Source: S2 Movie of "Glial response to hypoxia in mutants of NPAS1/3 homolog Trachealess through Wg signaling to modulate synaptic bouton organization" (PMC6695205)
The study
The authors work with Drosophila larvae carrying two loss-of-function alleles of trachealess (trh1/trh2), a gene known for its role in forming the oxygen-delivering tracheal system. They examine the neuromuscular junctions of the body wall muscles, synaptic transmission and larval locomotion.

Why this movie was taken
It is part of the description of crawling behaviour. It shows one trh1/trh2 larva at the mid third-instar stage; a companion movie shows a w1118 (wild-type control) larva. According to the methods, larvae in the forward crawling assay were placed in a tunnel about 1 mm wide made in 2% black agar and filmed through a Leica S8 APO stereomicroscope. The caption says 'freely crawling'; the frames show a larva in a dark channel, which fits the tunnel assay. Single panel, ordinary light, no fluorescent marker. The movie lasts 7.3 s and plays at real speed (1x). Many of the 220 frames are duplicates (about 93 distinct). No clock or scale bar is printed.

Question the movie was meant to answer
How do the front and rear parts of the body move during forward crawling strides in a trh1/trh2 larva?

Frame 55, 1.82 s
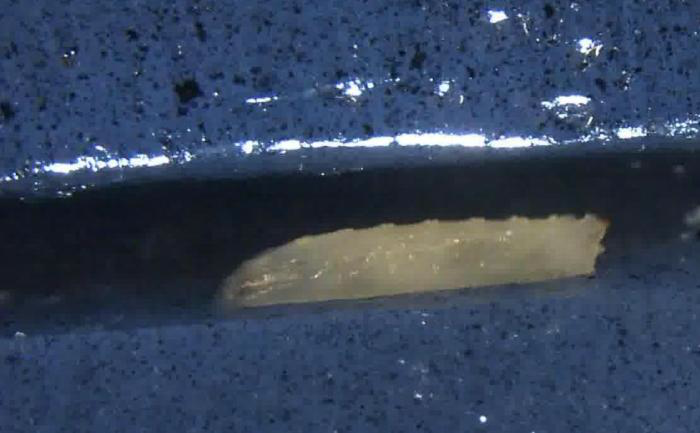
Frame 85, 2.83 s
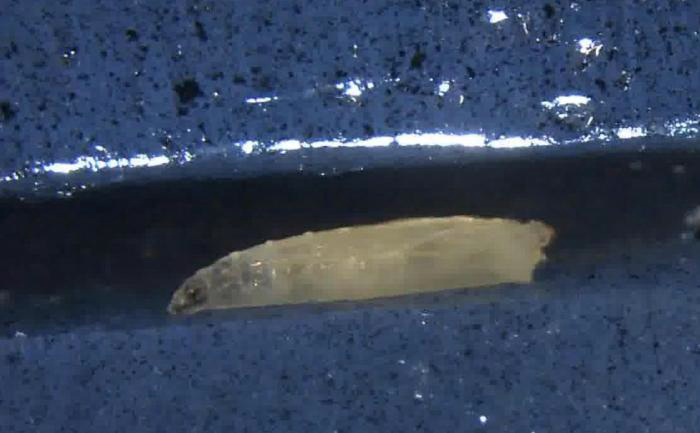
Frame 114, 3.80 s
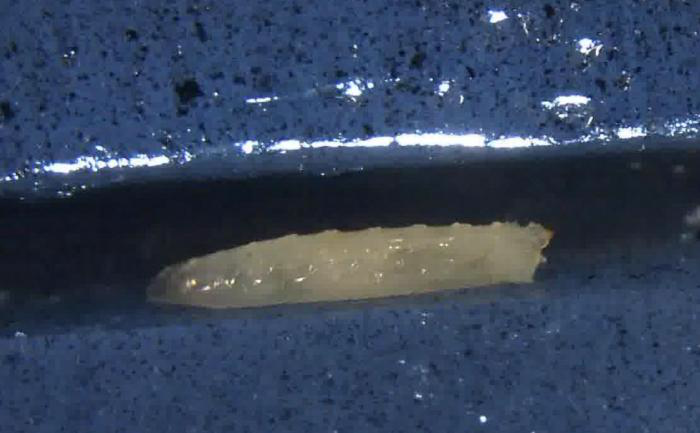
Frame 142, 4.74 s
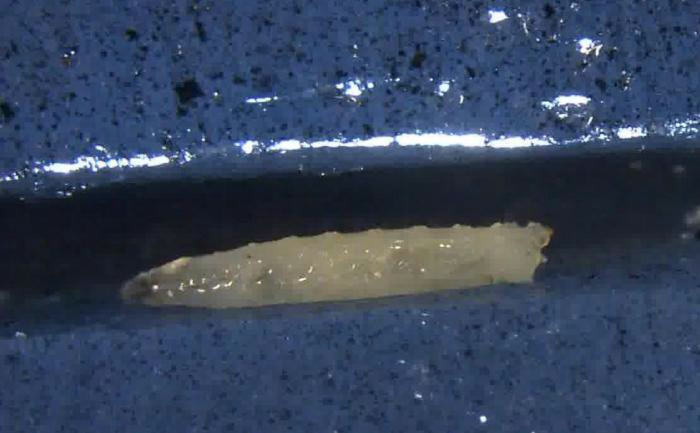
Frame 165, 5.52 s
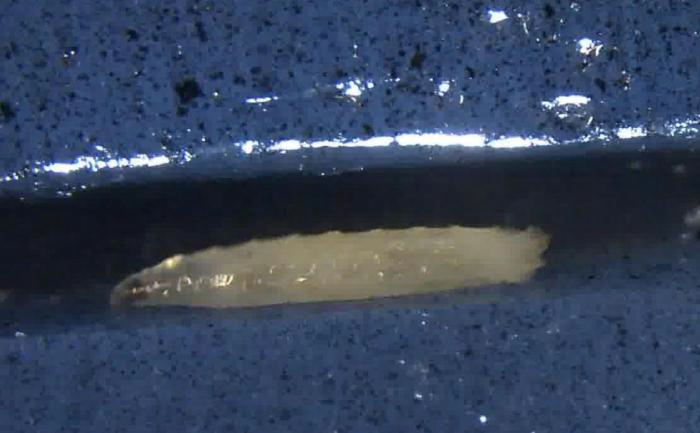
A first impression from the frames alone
The paused stride lacks the early tail shift that accompanies head extension in the other strides. Seen: while the head extends, the tail already shifts forward before its fast pull, by roughly 2-3% of body length at about 1.85-2.5 s and 3% or more at 6.5-6.9 s. In the paused stride the tail does not move detectably from about 2.9 to 5.2 s, although the head extends. Once it starts, the fast pull is much like the others: about 30 versus 33-35 units of travel over two successive postures (by eye, on the contact sheets). Most of the shortfall in the third tail step (about 12% versus 15-16%) therefore comes from the missing early shift, not from a weaker pull. Inference: a tail step may have two parts, a variable early release coupled to head extension and a stereotyped contraction. The early part would show whether the next cycle has already been started before the current wave ends. A 2.4 s pause would then be a failure to overlap cycles rather than weak muscle. Only one paused stride is seen, and a new posture appears only about every quarter second.

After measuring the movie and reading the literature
Tail stays planted during a mutant larva's pause
In one of four strides of one trh mutant larva the tail stayed fixed for about two seconds while the head stretched forward, with less creeping of the tail before its pull than in the other three; but a normal larva crept most before its own longest wait, so the creep does not tell when the next stride will start.

The prediction that would make this finding important was tested and did not hold in the control, so that comes first. If tail creep shows that the next cycle has already been started, little creep should go with a long wait. Six intervals could be measured. The mutant's three fit: waits of 1.46, 2.69 and 1.23 s with 13.0, 5.0 and 15.0 px of creep. The w1118 larva's three do not: 1.46, 1.23 and 2.46 s with 2.4, 8.4 and 12.4 px. Its longest wait had the most creep. That larva also lifted its head, so its pause may be of another kind; but two larvae that disagree give no support.

The observation itself is partly right. In 1 of 4 mutant strides the tail stayed within about a pixel from 2.8 to 5.0 s while the head advanced about 60 px. The head kept moving, so this is not a frozen clip, though new postures come only every quarter second. Creep at the rear-most tip was 16.5, 13.0, 5.0 and 15.0 px in the four strides: reduced in the paused one, not absent.

The claim that missing creep explains most of the short step depends on the edge chosen. At the tip it does. At the ventral edge, 4-6 px were lost early and 9-14 px in the fast pull. A simulated single smooth pull, sampled like the movie, also yields 2-29 px of apparent creep from phase alone. The smaller total step is firmer.

The creep has a recognisable form. In 4 of 4 mutant strides, the paused one included, the upper tail tip moved one posture before the ventral edge. In w1118 this was clear in only 1 of 4 strides, which counts against my own view that it is a general opening of the stride. Simple drag by the head is disfavoured, because the longest body stretch moved the tail least, but anchoring was not measured.

The paper describes abrupt tail movements and uncoordinated strides. Its Fig 6D already plots a mutant tail that is nearly flat before three steps and sloped before a fourth, at similar intervals (by eye). Fig 8 and S6 Fig add no movement data. Normal larvae are known to vary the time between waves, with posterior activity in it.

What remains is one planted-tail stride in one larva: real, probably ordinary variation, cause untested.

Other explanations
1. First reader's idea: early shift shows that the next cycle has already been started; its lack means failed overlap (about 10%). For: 3 of 3 mutant intervals are ordered that way. Against: the 3 w1118 intervals are not, and in the paper's mutant kymograph intervals of similar length appear with and without drift (by eye). Nothing in the movie marks when the next cycle starts.

2. Passive drag by the extending head (about 15%). For: drift occurs during head extension. Against: in S3 the head advances about 60 px with the tail moving about 1 px up to 5.0 s, and the body is then at its longest (412-424 px against 396-402 before the S2 and S4 pulls). A firmer anchor in S3 would rescue it; anchoring was not measured.

3. Sampling and blur explain much of the early/fast split (about 35%, can coexist). For: phase alone gives 2-29 px. Against: the smaller S3 total does not depend on phase.

4. Weaker posterior drive, fitting the paper's lower A6 quantal content, as a contributor to the short S3 step (about 25%, can coexist). For: the ventral edge lost 9-14 px in the pull. Against: one stride; tip travel in the pull is near normal (42 versus 44-48 px).

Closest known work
Nearest: PMC10409504 (passages read). Same: crawling frequency is varied mainly through the interwave period, wave and interwave durations are uncorrelated, and posterior segments are active before the wave. Differs: normal larvae; no measure of upper versus lower tail edge. What is left as new: only one planted-tail stride in one mutant larva.

PMC9199175 (passages read): piston model with head and tail moving together at stride start. Differs: S3 shows head extension without tail movement.

PMC11265794 (passages read): tail processes temporarily anchor before A8 swings. Same idea of staged release; differs: contact mapping in normal larvae.

PMC9958210 (not opened; search abstract only): tail looseness on slippery surfaces.

PMC6695205, source paper (passages read).

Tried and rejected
My first draft said that w1118 shows the same tilt. The count is 1 of 4 strides, so this was withdrawn. Its row averages also contained misread w1118 rows; medians replaced them, changing the w1118 pause shift to about 484 to 470 px dorsal and 474 to 464 px ventral. A colour mask worked for the mutant but failed on w1118; the lowest band of a check also failed. The lowest mutant rows of a check are contaminated by the agar edge and were not used. Head position was read by eye because the dim head defeats thresholding. A frozen-clip artefact was rejected because the head moves during the pause. The simulation uses an assumed pull shape and does not prove that the split is false.

